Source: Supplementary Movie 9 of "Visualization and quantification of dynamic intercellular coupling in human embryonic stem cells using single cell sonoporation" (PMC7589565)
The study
The authors attach RGD-coated microbubbles to cultured human embryonic stem cells (line H9) and apply one short ultrasound pulse. A bubble driven by the pulse opens a transient pore in the membrane of the cell it sits on (sonoporation). They use this to study communication between cells in colonies.

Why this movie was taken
It is one of the calcium recordings, made in a colony where one cell is targeted through a microbubble (8 µs pulse, 0.4 MPa). Cells are loaded with the calcium indicator fura-2. The single panel is a ratiometric pseudocolour image from a widefield microscope (20× objective): hue encodes the 340/380 nm ratio, which rises with free intracellular calcium (blue presumably low, red high; no colour bar is shown), and brightness follows the 340 nm intensity. Coloured speckle outside the colony is probably background noise. The file has 89 frames with no printed clock, scale bar, pulse mark or bubble label; the frame interval of this file and the frame of the pulse are not stated.

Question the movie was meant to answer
Does intracellular calcium change in the colony after the pulse, and if so in which cells, where and when?

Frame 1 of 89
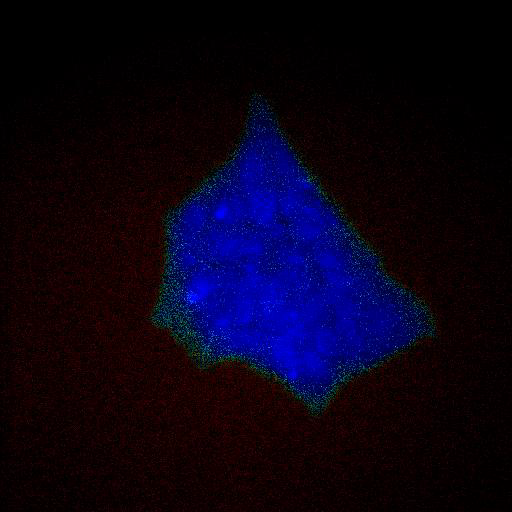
Human embryonic stem cells grow as a compact epithelial colony, and here several dozen or so adhere into one island with tapering corners, their borders too blurred in widefield to count. Such cells normally hold cytosolic calcium near 100 nM, about ten-thousandfold below the medium, by pumping it out across the plasma membrane and into the endoplasmic reticulum. That gradient makes the membrane a sensitive target: a pore opened by the pulsed bubble should let calcium pour into one cell. In other epithelia, a wounded cell can then recruit its neighbours by passing IP3 or calcium through gap junctions, or by leaking ATP that activates purinergic receptors and releases stored calcium. The experiment asks whether this colony does likewise.

For now the colony looks at rest. Fura-2 reports a uniformly low ratio throughout the interior, with no cell or group standing out as calcium-high. A few cells, notably near the left flank, are brighter at the same low ratio, so they probably hold more dye or are thicker or rounded rather than signalling. The higher, speckled ratio along the thin margin is most likely noise where little dye contributes, not a calcium rim. Neither the targeted cell nor the pulse can be identified yet.

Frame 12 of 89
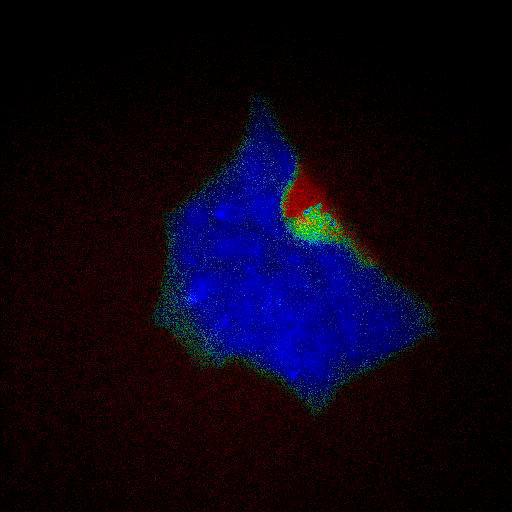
The resting phase has ended: calcium surged at frame 11 in a patch on the colony's upper right flank, most likely because the pulsed bubble opened a pore there and let calcium run down its steep gradient into the cytosol. Fura-2 stayed at its low ratio through frame 10 and read very high across this patch one frame later, so the rise is abrupt on this movie's sampling. By frame 12 a second patch just below, still near rest in frame 11, has reached an intermediate ratio.

The first patch is probably the targeted cell, although no bubble is visible to confirm it. The second could be an immediate neighbour, recruited through gap junctions or released ATP or leaking through its own membrane, or it could be another part of one large injured cell; blurred borders and out-of-focus light prevent a decision. The high-ratio haze just outside the margin brightens briefly, which could be glow from these cells or dye leaking into calcium-rich medium. The rest of the colony remains at its low ratio, so any spread is still local.

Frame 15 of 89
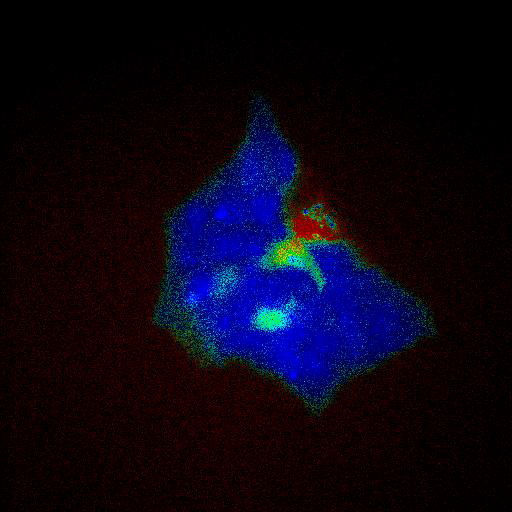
The calcium response is now recruiting cells inside the colony, selectively rather than as a solid front. The patch below the probable target, intermediate in frame 12, reaches a very high ratio by frame 13. A cell or small group beneath it begins rising in frame 14 and strengthens by frame 15, sending a curved arm between quieter cells. Deeper in, a separate patch turns on faintly in frame 14 and clearly in frame 15, when a weaker one appears toward the left flank.

Meanwhile the probable target fades to under a third of its resting brightness, so it has likely lost fura-2 through an unsealed pore; its ratio no longer reports calcium reliably. The patch below it has also begun to dim while its ratio stays very high, so it may be leaking dye too rather than simply relaying a signal.

Low-ratio cells lie between the responders, including some touching the injured area. Released ATP acting on unequally sensitive cells could explain this, as could gap-junction relay through cells that stay below threshold. In such waves, IP3-driven store release often supplies the calcium, but this movie cannot show the source.

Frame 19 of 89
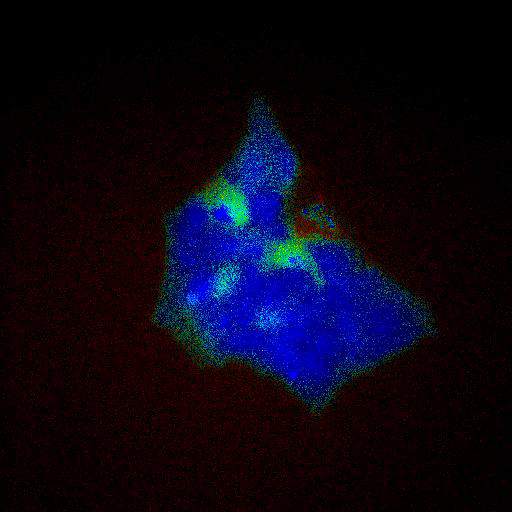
The colony now shows both halves of a calcium transient: early distant responders are recovering while new cells switch on. The deep patch holds its peak through frame 16, then falls most of the way to rest by frame 19. The left-flank patch strengthens sharply in frame 16 and is declining by frame 18. Pumps returning calcium to the endoplasmic reticulum and out of the cell probably drive these recoveries as release wanes.

On the upper left flank, a cell group starts rising in frame 17 and becomes strong by frame 19, curving around a cell that stays low. The upper lobe and the cells between this group and the injury rise only weakly. The new group is nearer the injury than the deep patch yet responds later, so distance alone does not set the timing; unequal ATP sensitivity or an indirect relay could.

The cells just beneath the injury, which reached the highest ratio of the recovering responders, decline more slowly than the deep patch, perhaps because they took a larger calcium load. The second injured patch, by contrast, keeps a very high ratio while its dye drains to less than half, as the probable target's did before it. Its membrane is therefore probably breached, or it is losing dye through junctions with the leaking target.

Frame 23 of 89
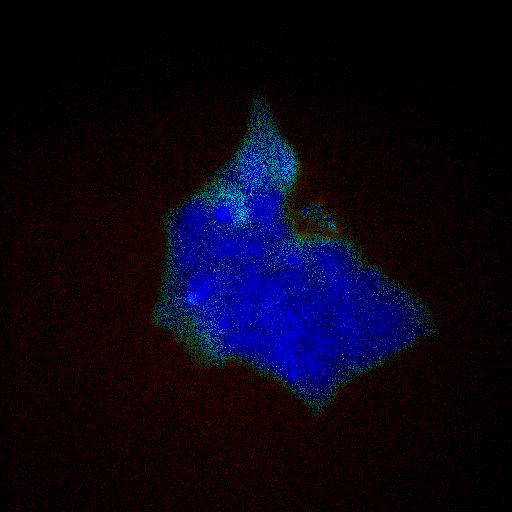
The colony is now mostly clearing its calcium: nearly every inner responder returns toward the resting ratio, while one late response builds in the upper lobe. The deep patch is back near baseline by frame 21 and the left-flank patch by about frame 22. The cells just beneath the injury fall steadily to near rest by frame 23, and the upper-left group, which holds through frame 20, declines clearly by frame 23. Cells thus recover roughly in the order they were recruited, except that the cells beneath the injury are slower than the deep patch that started with them. They keep their dye signal as the ratio drops, so pumps and waning release, rather than leakage, probably explain the fall, and their membranes are probably intact.

The upper lobe, only weakly raised before, strengthens over frames 22 and 23, mostly on its side facing the injury. Its lateness despite being close again argues against simple distance-dependent spread.

The two injured patches do not recover: both are now a dim, mixed-ratio remnant, consistent with lasting dye loss and perhaps failed resealing. The dye-depleted area is about four times that of a single deep responder, so more than one cell has probably leaked, unless the target is unusually spread out.

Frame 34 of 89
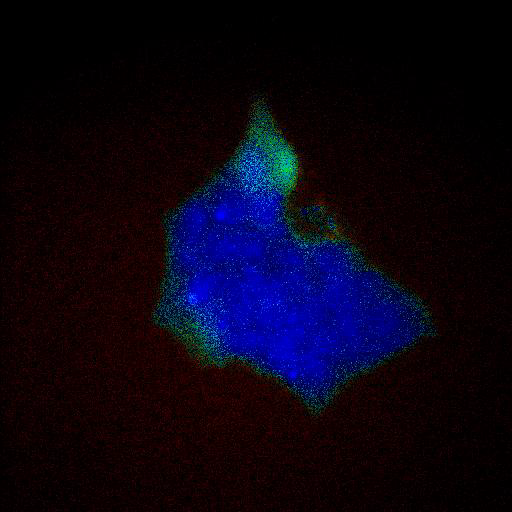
Most of the colony has restored low calcium, but a cell or small group on the injury-facing side of the upper lobe is still accumulating it. Its fura-2 ratio climbs gradually from frame 23 to frame 34 without a clear peak, and the lobe's thin tip rises at about the same pace, so the tip may be part of the same cell or group. The adjoining half of the lobe stays only slightly raised, so calcium handling differs sharply between neighbours.

This slow ramp contrasts with the earlier responders, which rose within a few frames and then recovered. It suggests sustained entry outpacing the pumps, perhaps through store-operated channels, prolonged ATP signalling or minor membrane damage near the bubble. The cells keep a strong dye signal, which argues against a large open pore but does not exclude a small leak.

The upper-left group returns to near rest by about frame 27 and the cells beneath the injury stay low, with no second wave visible. The lower-left margin is an exception: its ratio has crept up since the injury and stays modestly raised without losing dye. The injured patches remain a dim remnant, showing no recovery.

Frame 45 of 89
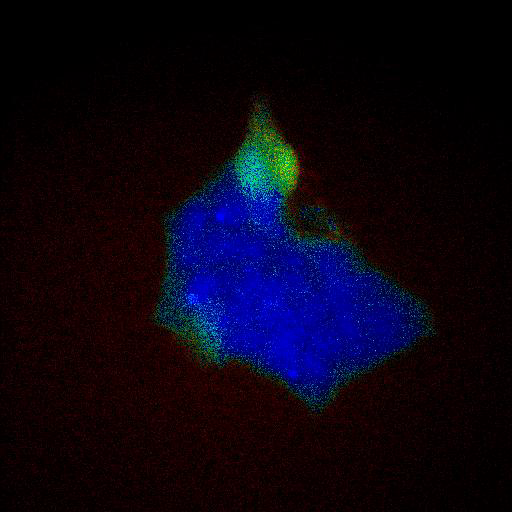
The upper lobe is failing to restore low calcium, and the overload now involves both of its halves. On the injury-facing side, the fura-2 ratio keeps climbing gradually to frame 45 without a peak. The adjoining half, only slightly raised at frame 34, follows at a lower level, beginning to climb around frame 37 and steepening after about frame 41.

Entry or release therefore still outpaces the pumps, with no recovery phase like that of the earlier responders. The second half may receive calcium or IP3 through gap junctions, or it may have its own slow leak; the delay fits either. Cells at the lobe's base stay near rest, so they either clear what reaches them or are poorly coupled; in other cells, high calcium can close gap junctions.

Rising calcium itself boosts the 340 nm signal, so the lobe's retained brightness could mask slow dye loss, though not the rapid loss seen at the injury. The rest of the colony shows no second wave, but the lower-left margin, well away from the injury, also keeps drifting slightly upward.

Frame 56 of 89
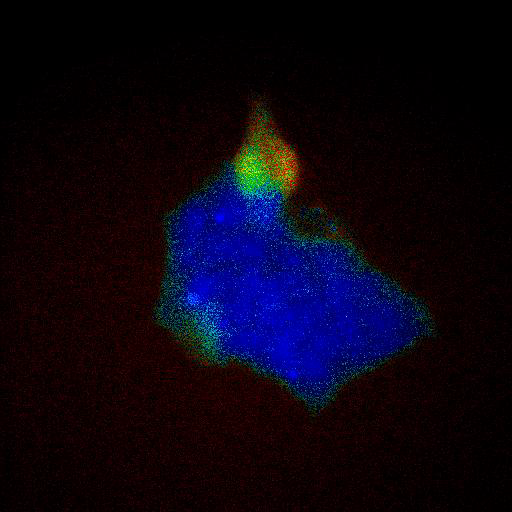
The upper lobe is drifting further into calcium overload, with pumps and stores failing to balance the load in either half. On the injury-facing side, the fura-2 ratio climbs steadily into the very high range, most clearly after about frame 51, and still shows no peak. The other half keeps rising behind it and by frame 56 reaches roughly the level its neighbour had at frame 45. This lagged ramp fits calcium or IP3 passing between coupled cells, but two separate slow leaks would look similar.

The injury-facing half does not clearly brighten as its ratio rises, so slow dye loss through a damaged membrane remains possible. Overload this prolonged can harm mitochondria and activate calpains in other cells, but no shape change here shows that the lobe is dying.

The lobe's base rises little, leaving a steep calcium boundary that suggests weak coupling or effective clearance there. Away from the lobe only the lower-left margin remains raised, modestly and with its dye retained, and the injured patches remain an unrecovered remnant.

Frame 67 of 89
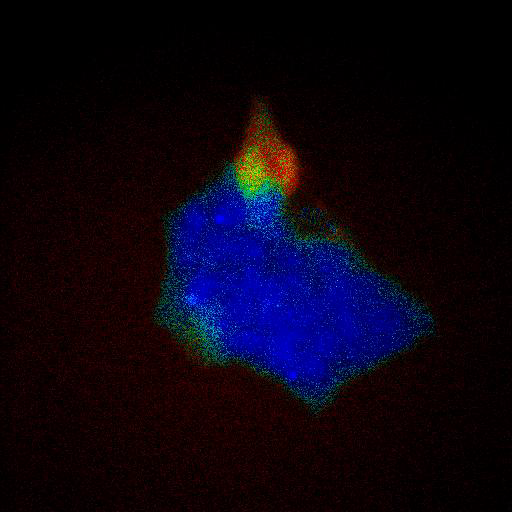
The upper lobe still cannot restore low calcium: its injury-facing half has levelled off at a very high ratio, while the other half is still loading. The injury-facing half moves from a mixed high ratio to an almost uniformly very high one, with most of the gain made by about frame 60, and the lobe's tip keeps pace. The other half passes beyond its intermediate level from about frame 60, keeping its lag and rising more slowly by frame 67. Continued entry through a slow leak or open channels, with pumps slowed by falling ATP, is a probable cause, though ATP is not measured here.

The plateau may be a balance between entry and clearance, but it may also be fura-2's saturation or the top of the display scale, so further calcium gain would be hard to see. The half gets little brighter, and dye loss could also push its ratio toward the high background.

The lobe's base now rises slightly where it meets both halves, so the boundary is leaky rather than sealed, unless out-of-focus light explains it. The lower-left margin holds the modest elevation it built up gradually after the injury; its steady brightness argues against dye loss there. No new wave appears elsewhere.

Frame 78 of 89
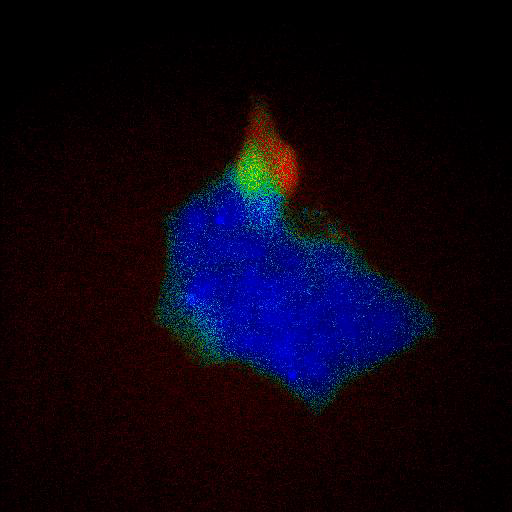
The upper lobe's two halves are now parting ways: the half away from the injury is beginning to lower its calcium, while the injury-facing half stays overloaded. In the former, fura-2 drifts back from a mixed, fairly high ratio toward an intermediate one, most clearly from about frame 73. The fall is slow and partial, so pumps probably only just outpace entry or release.

The injury-facing half keeps a nearly uniform, very high ratio, possibly at the ceiling of the dye or display, and the boundary between the halves sharpens. If that half is truly not falling, calcium flow between coupled cells is a poorer explanation for the other half's load: coupling may have closed, as high calcium can cause in other cells, or the second half may have had its own leak that is now resealing. A fall hidden by saturation would leave flow between them possible.

The lobe's base remains slightly raised, without a clear advance into the colony. The lower-left margin starts to ease back too, still above rest. Elsewhere no new wave appears, and the injured patches stay unrecovered.

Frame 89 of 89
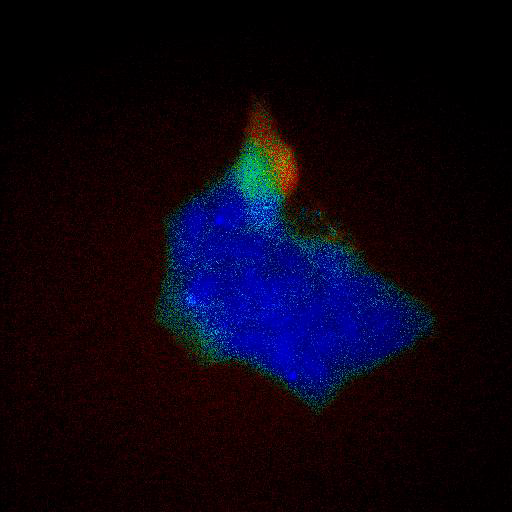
The upper lobe is now regaining control of its calcium in both halves, though neither reaches rest before the movie ends. The half away from the injury continues its decline, with fura-2 moving from an intermediate to a lower ratio by frame 89. The injury-facing half begins to fall too, from a nearly uniform very high ratio to a mixed, slightly lower one, from about frames 79 to 83. Extrusion and store uptake probably now exceed entry, as a leak reseals or channels close.

This reversal argues against irreversible overload, and against dye loss alone, which should push the ratio toward the high background. If the injury-facing half was saturating the dye, its decline may have begun unseen, so calcium flow between the halves remains possible.

The tip stays high and the base slightly raised, without advancing. A thin band of cells bordering the injury has crept slightly above rest and the lower-left margin is still modestly raised; most of the colony stays near rest, and the injured patches never recover.

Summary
Embryonic stem cells hold cytosolic calcium far below the medium's level, so a pore opened by a pulsed bubble should admit calcium at once and may prompt signals to neighbours. The colony rests through frame 10. At frame 11, fura-2 reports a surge on the upper right flank, in the probable target; by frames 12–13 a second patch below it is very high too. Both then lose most of their dye, the target by about frame 15 and the second patch by about frame 23, and neither recovers. Cells just beneath them and a deep patch respond from frame 14, a left-flank patch from frame 15 and an upper-left group from frame 17. These cells keep their dye and return to near rest by frame 27, probably through pumping and waning release.

The upper lobe behaves differently. Its injury-facing half and tip ramp up from about frame 22 and level off at a very high ratio from about frame 60, with the other half lagging. The latter declines from about frame 73, the former slightly from about frames 79–83. Neither is at rest by frame 89. The lower-left margin also rises slowly and modestly, then partly eases. Gap junctions or released ATP could carry the signal; neither was tested here.

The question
Partly answered. Calcium does change, first at the upper right flank (onset between frames 10 and 11), then in scattered inner cells (frames 14–20) and finally, slowly, in the upper lobe (frames 22–89). Frame 1 shows rest, frame 19 the selective transients, frame 34 their recovery beside the lobe's ramp, frame 67 the lobe at a very high ratio and frame 89 its partial recovery. Many cells stay near rest throughout.

The target is inferred because neither bubble nor pulse is marked. The lasting dye loss covers about four times the area of one deep responder, so more than one cell may have been breached. This file has no clock; two sister recordings print about 3.45 s per frame, and at that rate the deep patch would respond roughly 10 s after the injury and the lobe's ramp would last minutes. Blur prevents a count of responders, and the movie cannot separate entry from store release or identify the messenger.

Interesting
First, recruitment skips cells: by frame 19 responders are separated by low-ratio cells, some nearer the injury. In a sister recording of another colony (Movie 10) the response instead grows as one nearly continuous area. Unequal ATP sensitivity or sub-threshold relay could explain the gaps. I am confident in the pattern, not the cause. In endothelial cells, cavitation-injured cells do release ATP (PMC12111609), yet in corneal epithelial cells waves after membrane tears resisted both apyrase and a gap-junction inhibitor and depended mainly on stores (PMC11023258). Testing both blockers and store depletion here would help, as would repeated pulses to see whether the same cells respond.

Second, the lobe carries a slow, prolonged load that partly reverses. It could reflect a small membrane leak that reseals, or sustained channel entry. I am fairly sure of the time course, though saturation or dye loss could distort its peak. Propidium iodide, calcium-free medium after onset and store-operated channel blockers would separate these.

Third, a thin band of cells bordering the injury creeps slightly upward through the second half of the movie, more at frame 89 than at frame 67. This could be a weak calcium leak, but the band dimmed earlier and lies beside high-ratio haze, so my confidence is low. Longer recording with a calibrated ratio and unpulsed controls would decide.

